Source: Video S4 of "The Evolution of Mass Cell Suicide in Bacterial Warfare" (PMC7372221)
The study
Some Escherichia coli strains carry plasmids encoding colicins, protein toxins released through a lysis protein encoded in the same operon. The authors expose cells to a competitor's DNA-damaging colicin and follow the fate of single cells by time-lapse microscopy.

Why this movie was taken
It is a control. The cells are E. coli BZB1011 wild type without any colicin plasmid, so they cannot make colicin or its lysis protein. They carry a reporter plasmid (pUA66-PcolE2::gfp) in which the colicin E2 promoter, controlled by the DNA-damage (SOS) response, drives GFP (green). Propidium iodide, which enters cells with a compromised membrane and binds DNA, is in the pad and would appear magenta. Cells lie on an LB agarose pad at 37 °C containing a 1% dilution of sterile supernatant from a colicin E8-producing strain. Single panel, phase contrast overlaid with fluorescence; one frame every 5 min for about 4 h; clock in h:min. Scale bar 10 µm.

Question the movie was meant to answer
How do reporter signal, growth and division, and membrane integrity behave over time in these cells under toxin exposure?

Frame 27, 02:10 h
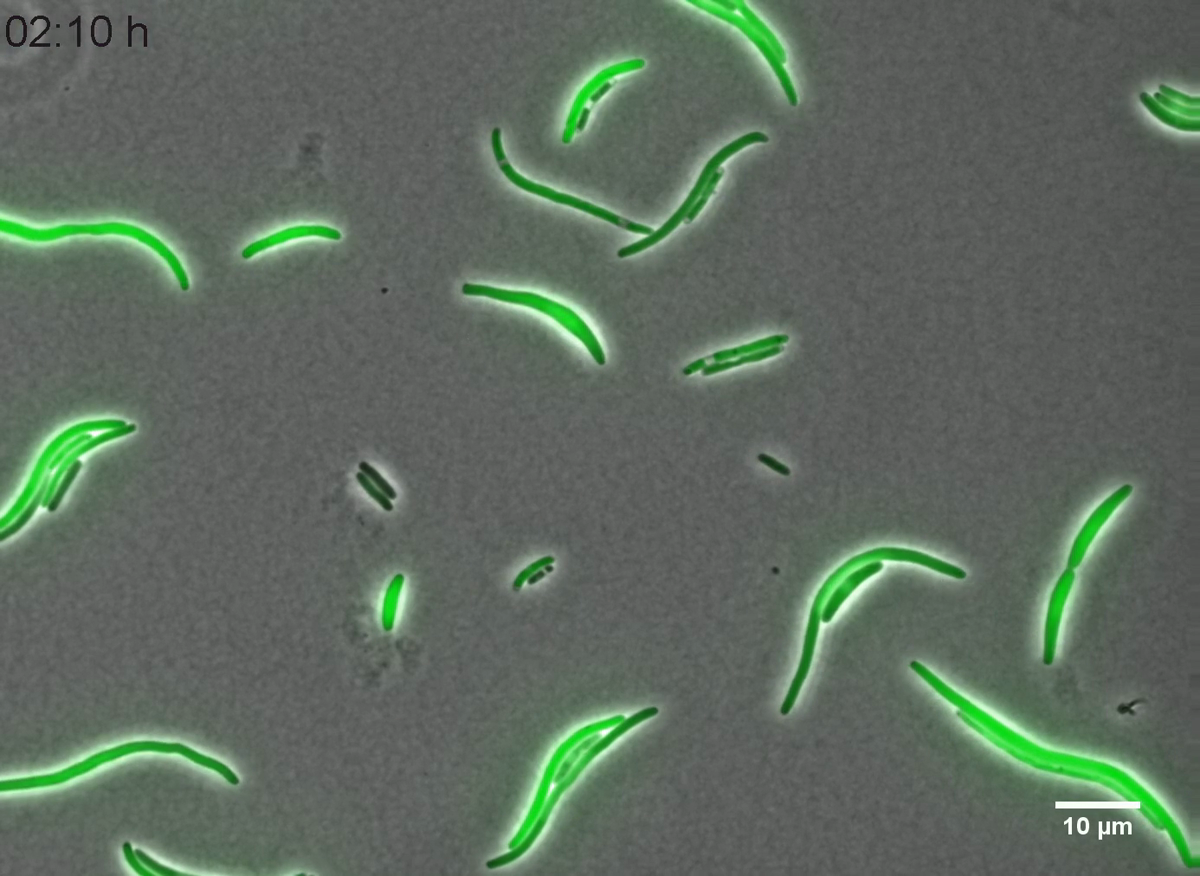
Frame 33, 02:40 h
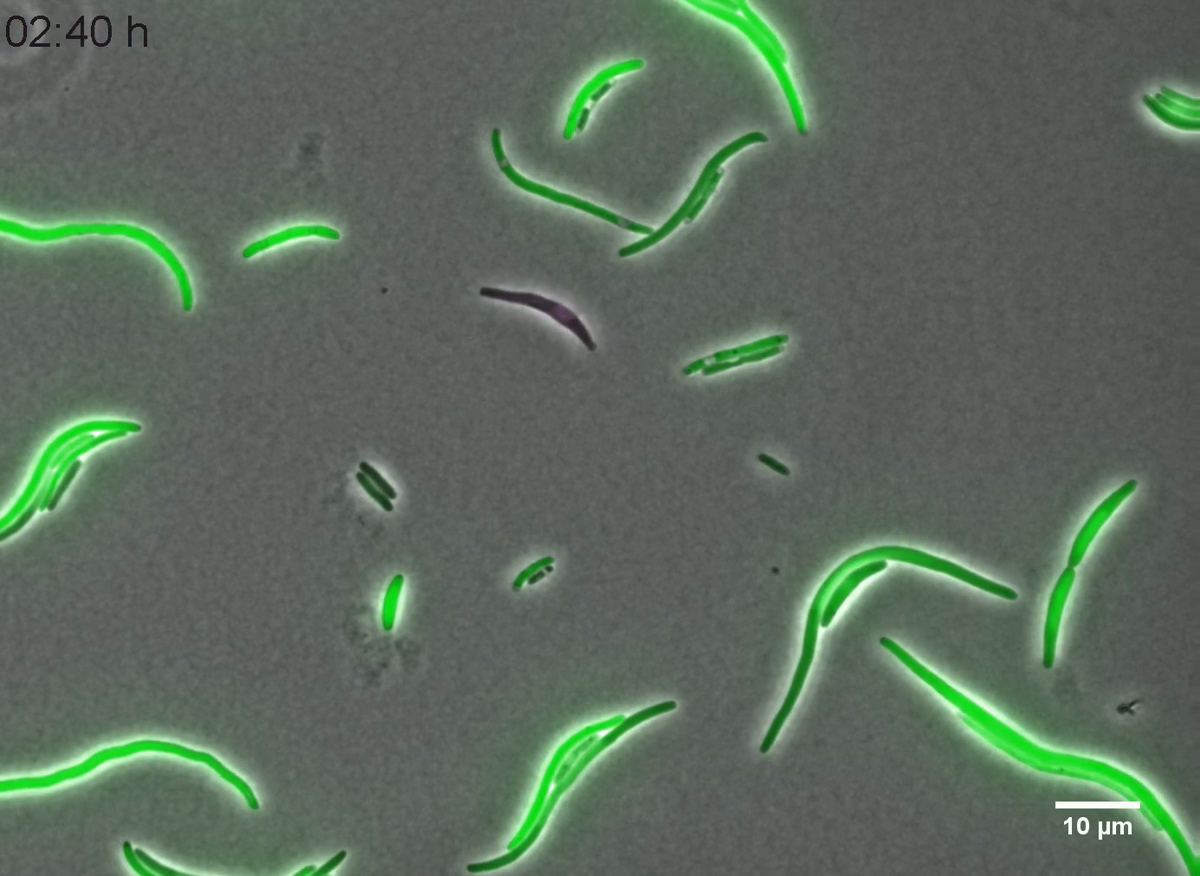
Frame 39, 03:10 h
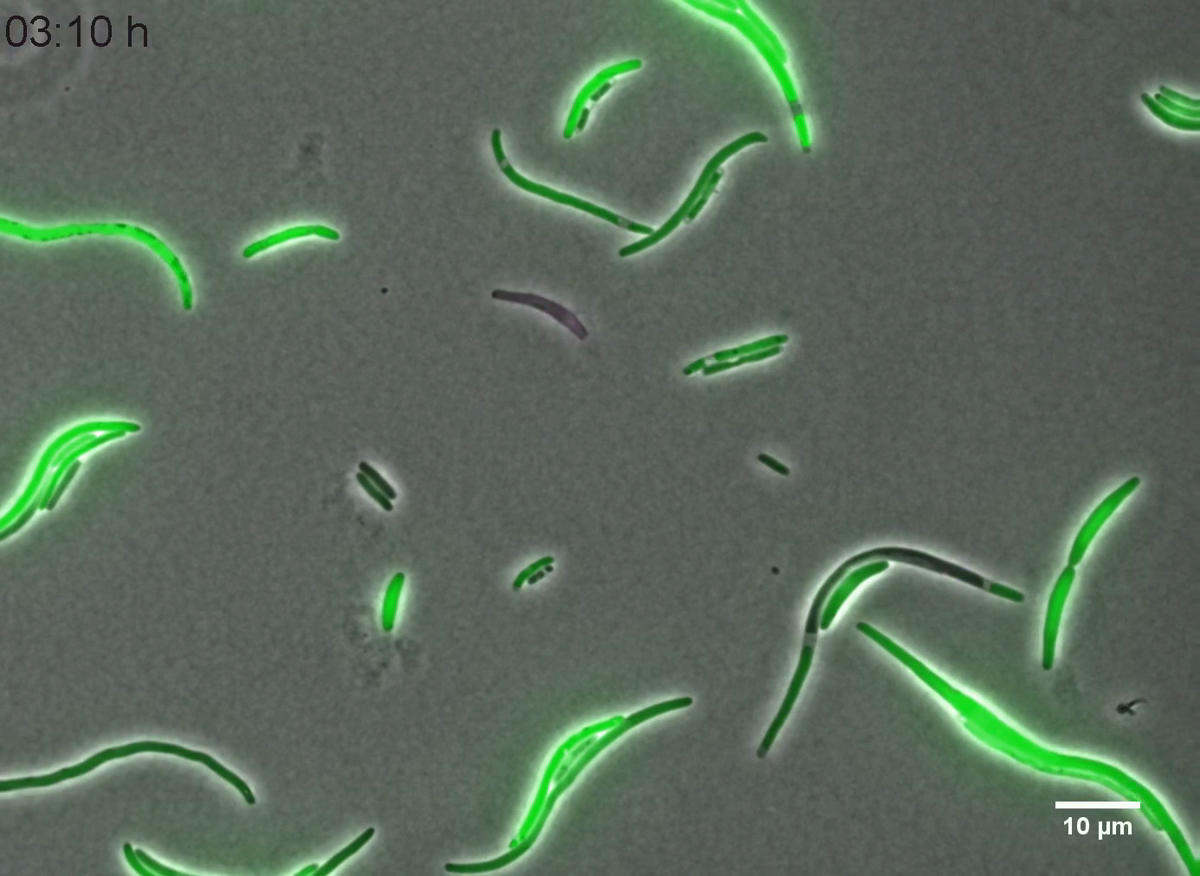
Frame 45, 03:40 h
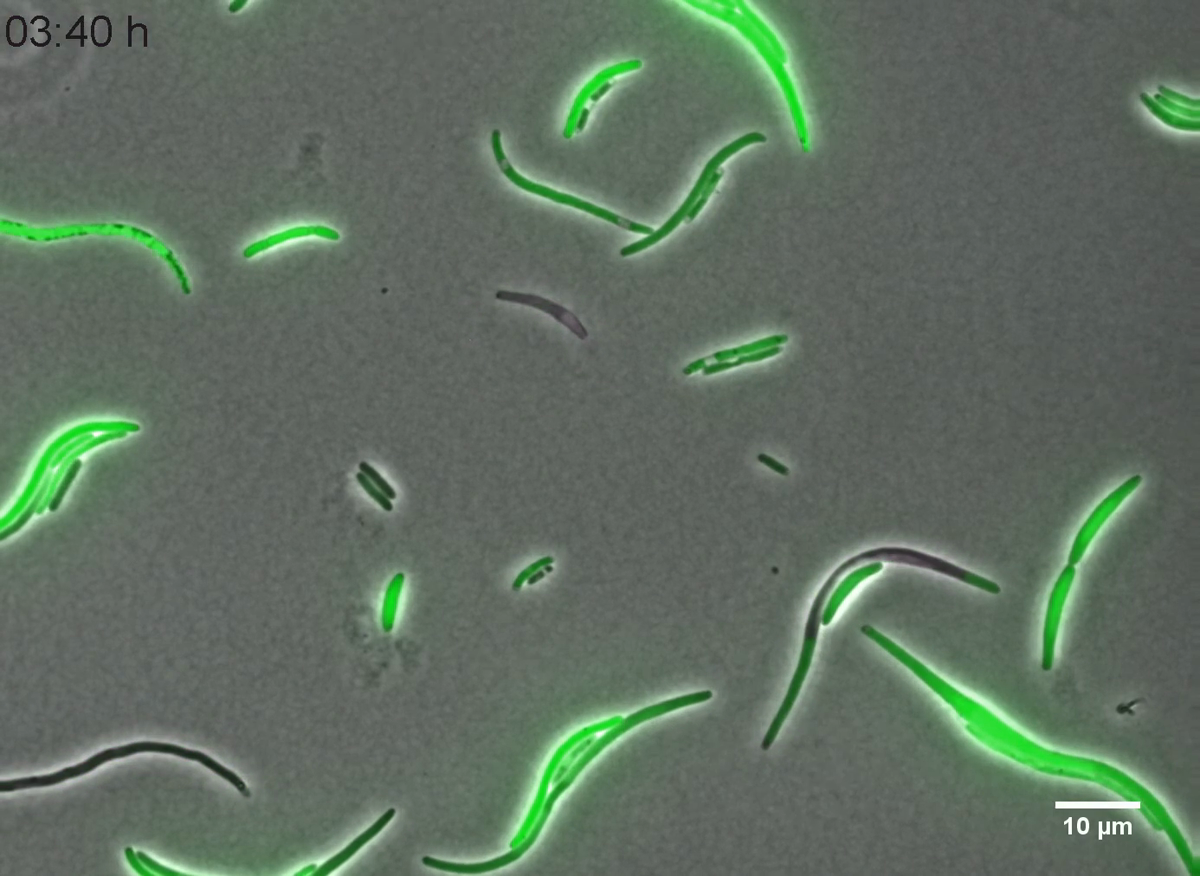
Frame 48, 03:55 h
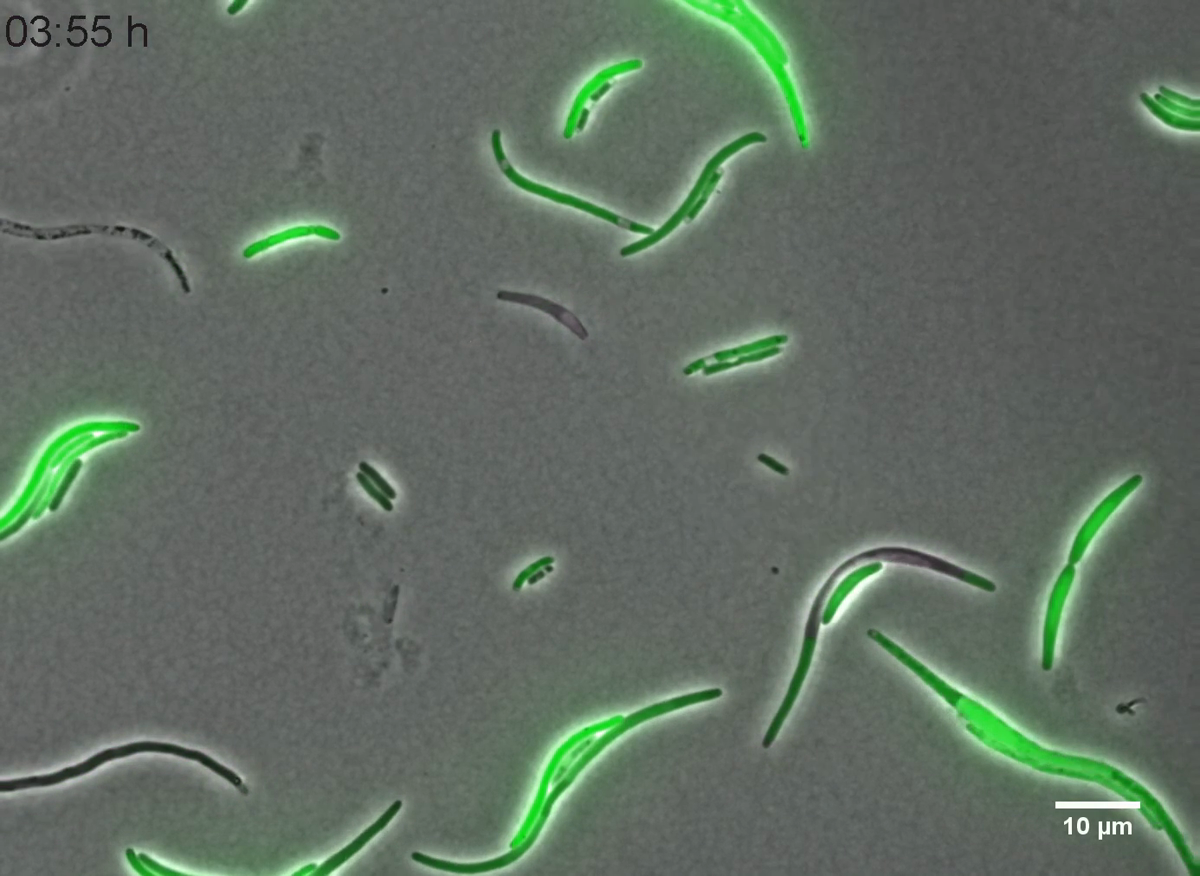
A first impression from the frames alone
Long filaments change state together within about 10-15 minutes, while short arrested cells do not. The notes count three filaments opening gaps at 02:50-02:55. Two further filaments change in the same window: the left-edge filament turns patchy by 03:00, and the lower-left filament stops growing and starts losing GFP from about 02:55. So five of the longest cells show gaps, mottling or leakage almost together, although they started at different brightness and are tens of micrometres apart. The short, already arrested rods show no new change. A shared osmotic, temperature or illumination event, acting only on long or still-expanding cells, would fit. So would an intrinsic clock: similar time since damage, or similar accumulated SOS products. From other work, E. coli has LexA-controlled membrane-acting toxins such as TisB and HokE, and cryptic prophages that carry lysis genes; their involvement here is a guess. The early failure at 02:15-02:25 shows that the timing is not absolute.

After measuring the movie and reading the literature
Dying filaments open gaps, not truly together
In one field of toxin-damaged bacteria, five long filaments each showed a gap, mottling or leakage within about 10 minutes, but three other long filaments did not, four short cells had opened the same gaps one to two hours earlier, and actual emptying of cells was spread over more than an hour.

The synchrony claim fails its main tests, though the events behind it are real.

These E. coli carry no colicin lysis gene, yet under a DNA-damaging colicin many filament and some fail. The first reader saw five long filaments change together at about 02:45-03:05, and short cells not. All five do change. The long filament beside its short partner extends to frame 35, then shortens, with gaps in both arms at 36 and rapid GFP loss in the middle. Gaps open at 35 in the bright pair and 36 in the top filament. The left filament mottles, and the lower-left stops and leaks.

But these are different events, and the contrast drawn is wrong. Two long filaments extend to the end without a step and a third sits arrested without a gap. Four short rods opened similar gaps at about frames 6-15, and filament A at 20. An automated scan for GFP loss finds five emptying cells, at 28-30, 37-39, 38-41, 46 and 46; the last pair includes a short rod. Thus emptying is not grouped at 34-38. Mixed first changes in 12 cells give a nominal P of 0.03 (0.01 among eight late cells), gaps alone 0.16; the window was chosen after looking. A weak shared component remains possible. Other positions on the pad would decide this; they are not available.

The microscope refocused at frame 36 and green fell 7-14% in static cells. Blurring a gapped frame to the earlier softness leaves all three gaps detected, so gaps are real; mottling and the first step of GFP loss are partly inflated.

The best reading is cell-by-cell shrinkage of cytoplasm, with leakage in some, at widely spread times. That mechanism is inferred from shape; turgor and membranes were not measured. Gap follows arrest closely in two filaments, but the top filament kept advancing while gapped. Wong et al. 2021 describe the same phenotype with ciprofloxacin. Figure 2B of the source paper shows such gaps in wild-type cells without comment, at 145 and 360 min, and Video S2 has them hours apart.

What may be new is small: in 2 of 8 gapped cells the gap closed after 15-20 min with no known shock, whereas ciprofloxacin condensation is called irreversible, barring brief reversal after hypo-osmotic shock. Neither cell is shown to recover. Also, Figure S1C plots this field only to about 125 min, before the failures; Figure 4A does count a few percent PI-positive cells.

Shared event and SOS toxins: not supported and untested, respectively.

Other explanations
1. Shared osmotic, temperature or light event (about 8%). For: three gaps open at frames 35, 36, 36, and two close at 39 and 40; nominal P 0.01-0.03 for mixed events. Against: 2 of 2 long filaments still growing to the end show no step; two of three static rods show no shrinkage (P5, single cell); the third varies 33.1-35.6 px with the soft focus, so is uninformative; emptying is not clustered. Missing test: other positions on the same pad, temperature log. Cannot be run.
2. Refocus or display (under 3% for the gaps; contributes to mottling and GFP onset). For: sharpening and green drop at 36. Against: blur test, gap already at 35, real shortening.
3. Intrinsic clock or SOS-product threshold (about 10%). For: nominal clustering. Against: failures from about 25 to 225 min under one exposure; bright arrested cells persist. TisB, HokE and prophages: untested; needs mutants.
4. Cell separation rather than shrinkage for the gaps that close (about 10%, those two only). Against: grey envelope spans the gap and it closes within a frame. No membrane marker.

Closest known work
PMC8055701 (opened, passages; Wong et al. 2021): ciprofloxacin and kanamycin in E. coli. Same: phase-light gaps, filamentation ceasing at condensation, lysis later. Differs: antibiotic, not DNase colicin; condensation called irreversible with ciprofloxacin except brief reversal in about 10% of condensed cells after hypo-osmotic shock. Left as new: colicin E8 as the trigger, and closing of gaps without a known shock in 2 filaments of this movie. No synchrony in the passages read.
PMC7372221 (source, opened): gap visible in Figure 2B, not discussed.
PMC11997105 (abstract only): TisB depolarization after antibiotic-induced DNA damage. PMC3295820 (abstract only): apoptosis-like death in E. coli. Neither tests this timing.

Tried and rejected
Common growth step: none in 2 of 2 growing filaments. Refocus creating gaps: rejected by the blur test. Threshold segmentation broke on bright and touching cells; kymographs used instead. The gap detector misses mottling and gives false hits at ends and between touching cells, so short-rod onsets are by eye. PI could only be estimated from the overlay: clearly above zero in the curved cell (11) and the right arm of the long filament (8), weak or nil (1-4) in the lower-left, left and short rod; strong green hides it, so 'leak with PI' is not claimed for all five.

